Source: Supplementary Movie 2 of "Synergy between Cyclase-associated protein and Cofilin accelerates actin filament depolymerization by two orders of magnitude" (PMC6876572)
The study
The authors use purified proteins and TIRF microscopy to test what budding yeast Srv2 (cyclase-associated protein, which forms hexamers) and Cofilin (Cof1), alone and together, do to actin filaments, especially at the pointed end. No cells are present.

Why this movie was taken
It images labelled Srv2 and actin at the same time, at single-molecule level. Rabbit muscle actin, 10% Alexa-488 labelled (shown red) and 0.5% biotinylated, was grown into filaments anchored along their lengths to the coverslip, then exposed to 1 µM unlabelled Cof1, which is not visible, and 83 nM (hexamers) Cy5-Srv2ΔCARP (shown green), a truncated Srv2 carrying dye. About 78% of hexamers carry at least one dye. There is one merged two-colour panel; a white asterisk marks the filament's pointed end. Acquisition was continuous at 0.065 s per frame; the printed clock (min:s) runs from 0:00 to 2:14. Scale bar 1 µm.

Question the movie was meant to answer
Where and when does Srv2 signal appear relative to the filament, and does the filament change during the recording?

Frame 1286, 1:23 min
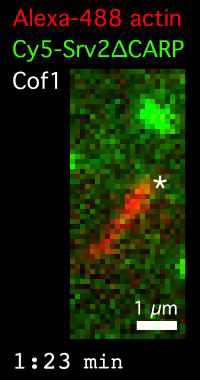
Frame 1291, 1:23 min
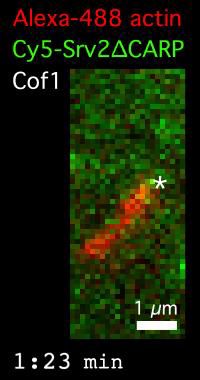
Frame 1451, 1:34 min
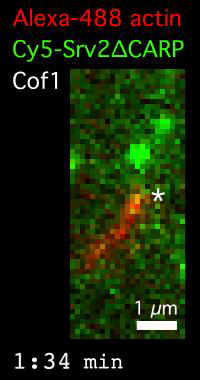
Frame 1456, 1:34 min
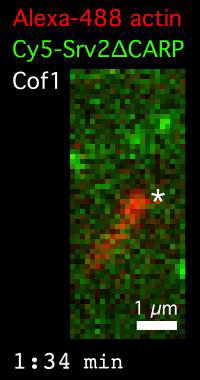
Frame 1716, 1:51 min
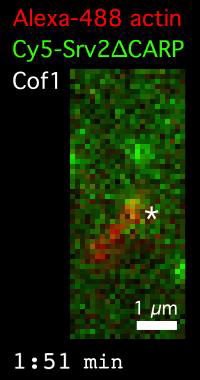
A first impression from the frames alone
Srv2 clusters reappear at the same few places on the vacated filament track. The notes treat clusters beyond the tip as drifting or loosely stuck protein, placed by their distance from the tip. In fixed glass coordinates on the contact sheets, several coincide. Spots at 1:20 (frame 1240) and 1:43 (1594) lie within about one pixel of each other, where the bright pointed-end cap sat at 0:33 (511). Spots at 1:34 (1451), 1:51 (1716) and 2:14 (2066) share a second place about 0.35-0.4 µm nearer the barbed end, close to where the tip stood around 0:53. The elongated cluster at 2:11 (2026) runs roughly along the same vacated stretch. Earlier sampled frames show no comparable spot at these two places before the tip arrived. Inference: the end may leave biotin-anchored actin subunits or short oligomers on the glass, and these recapture Srv2. The dull alternative is sticky glass or streptavidin patches that happen to lie on the track. That alternative would also weaken the 0:33 cap as evidence of tip binding. The pattern rests on a few sampled frames, and other clusters (0:59, 1:12, 1:56) are off the track.

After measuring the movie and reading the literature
One glass spot repeatedly catches Srv2, probably stickiness
After one shrinking actin filament had moved on, labelled Srv2 landed briefly 13 times in a minute at one small place on the line it used to occupy, but a place just off that line caught Srv2 even more often, so a sticky patch of glass is likelier than actin left behind.

The first limit is that this is one zone, on one filament, in one recording. The tests that would decide its cause - more filaments, anchoring without biotin, actin-free glass - cannot be run here.

The repeated visits are real. After removing overlays and checking drift, one zone on the old track received 13 separate Srv2 arrivals between 75 and 134 s, where a typical place received one. Movie 3 shows the same zone in frames our set lacks, but it is the same recording. The first reader's two places lie about 0.3 µm apart with other events between them, so they may be one zone stretched along the track. The 2:14 spot is too weak to count and the 2:11 cluster is diffuse and lower.

The vacated track as a whole is not a preferred surface. Above and below the zone, arrivals are near background, and the busiest interior place, with 22 arrivals, lies about 0.6 µm to the side. When the track's shape was shifted around the field, 23% of 267 placements contained a place at least as busy, and 9.7% had as high an average. The track clearly exceeds its left-hand controls but not its right-hand ones, which catch that other spot.

No labelled actin was seen at the zone: red there matches neighbouring glass, against about seven times more when the filament was present, and it does not rise during visits. A lasting piece of filament is unlikely; one or a few dark subunits remain possible. Visits are brief: 18 of 21 fill one sampled frame, against 35 of 61 at the tip.

Some results favour a remnant. Visits were rarer before the tip passed, with P between 0.026 and 0.077 depending on the box. Positions spread along the track more than across it, and more than at the off-track spot, though that test was chosen after seeing the data. The off-track spot also switched on late, without any tip passing.

The finding does not undermine tip binding much: the 0:33 cap sat at the tip for about 1.8 s, and averaged Srv2 signal follows the receding end in most time windows.

The authors mention non-specific binding to the slide, and their off-filament traces contain brief spikes; I saw no map in glass coordinates. The nearest paper, on Tapqir, treats such binding as a routine artefact. I put a sticky patch at about 65%, anchored remnants at 20% and a tethered aggregate at 10%. These causes are inferred; only the visits are seen.

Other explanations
1. Anchored actin left behind (about 20%). For: the three against-points above; 0.5% biotin gives roughly 2 anchored subunits per µm (arithmetic from Methods); the paper's model allows release as oligomers (Fig. 5). Against: one zone only; no red residue, and no red rise during visits (23.4±1.5 in 17 event frames, 22.1±0.4 off). A lasting filament stretch is unlikely; one or a few dark subunits are not excluded (90% carry no dye).
2. Tethered aggregate or debris arriving near 80 s (about 10%). For: off-track spots start at 82 s, with bright events at (8-9,16) at 83 and 116 s and at (24,17) at 117 s. Against: fitted amplitudes are similar to the off-track spot (mostly 2-3 against 2.3) and crossings at 68.6 and 73.8 s come earlier.
3. Noise, drift or repeated frames (<3%). Against: no negative excursion beyond 5 sd, stable fiducials, no duplicates, recovery in other frames.
4. Separate point: the 0:33 cap being sticky glass rather than tip binding (about 5%). It sits at the tip for about 1.8 s, is brighter (3.3-4.5), and averaged Srv2 signal follows the tip in most time windows. Against this: late visits come within 0.4-0.8 px of it.

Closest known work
PMC9183235 (Tapqir, opened at passages): nearest. Same: binder molecules stick non-specifically to the chamber surface in two-colour single-molecule TIRF, so off-target control sites are needed. Differs: no depolymerising filament, and I saw no repeated place on a vacated track. PMC6876572 (source, opened): reports non-specific Cy5-Srv2 binding and shows off-filament spikes; no map. PMC6876575 (opened at passages): N-CAP-GFP at pointed ends of biotin-anchored filaments, about 0.4 s residence; nothing on vacated glass in passages read. PMC10692737 (opened at passages): CAP at barbed ends; nothing on vacated glass. PMC12982735 and PMC11261557: search abstracts only, on non-specific binding in DNA-PAINT and on surface passivation. Left as new: only the untested idea of recapture by actin remnants, for which six searches found no paper.

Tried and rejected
Track-wide enrichment: one zone carries it. Two sharply separate sites: unresolved. Residual red: none. Red rise during visits: none, repeated with the final mask. Significance against shifted tracks: not reached, 23% by busiest place and 9.7% by mean; the placements overlap, so these are descriptive. First overlay mask hid bright green pixels; replaced by a white-only mask and counts redone. The off-track spot served as positive control and was found by the same measurement.

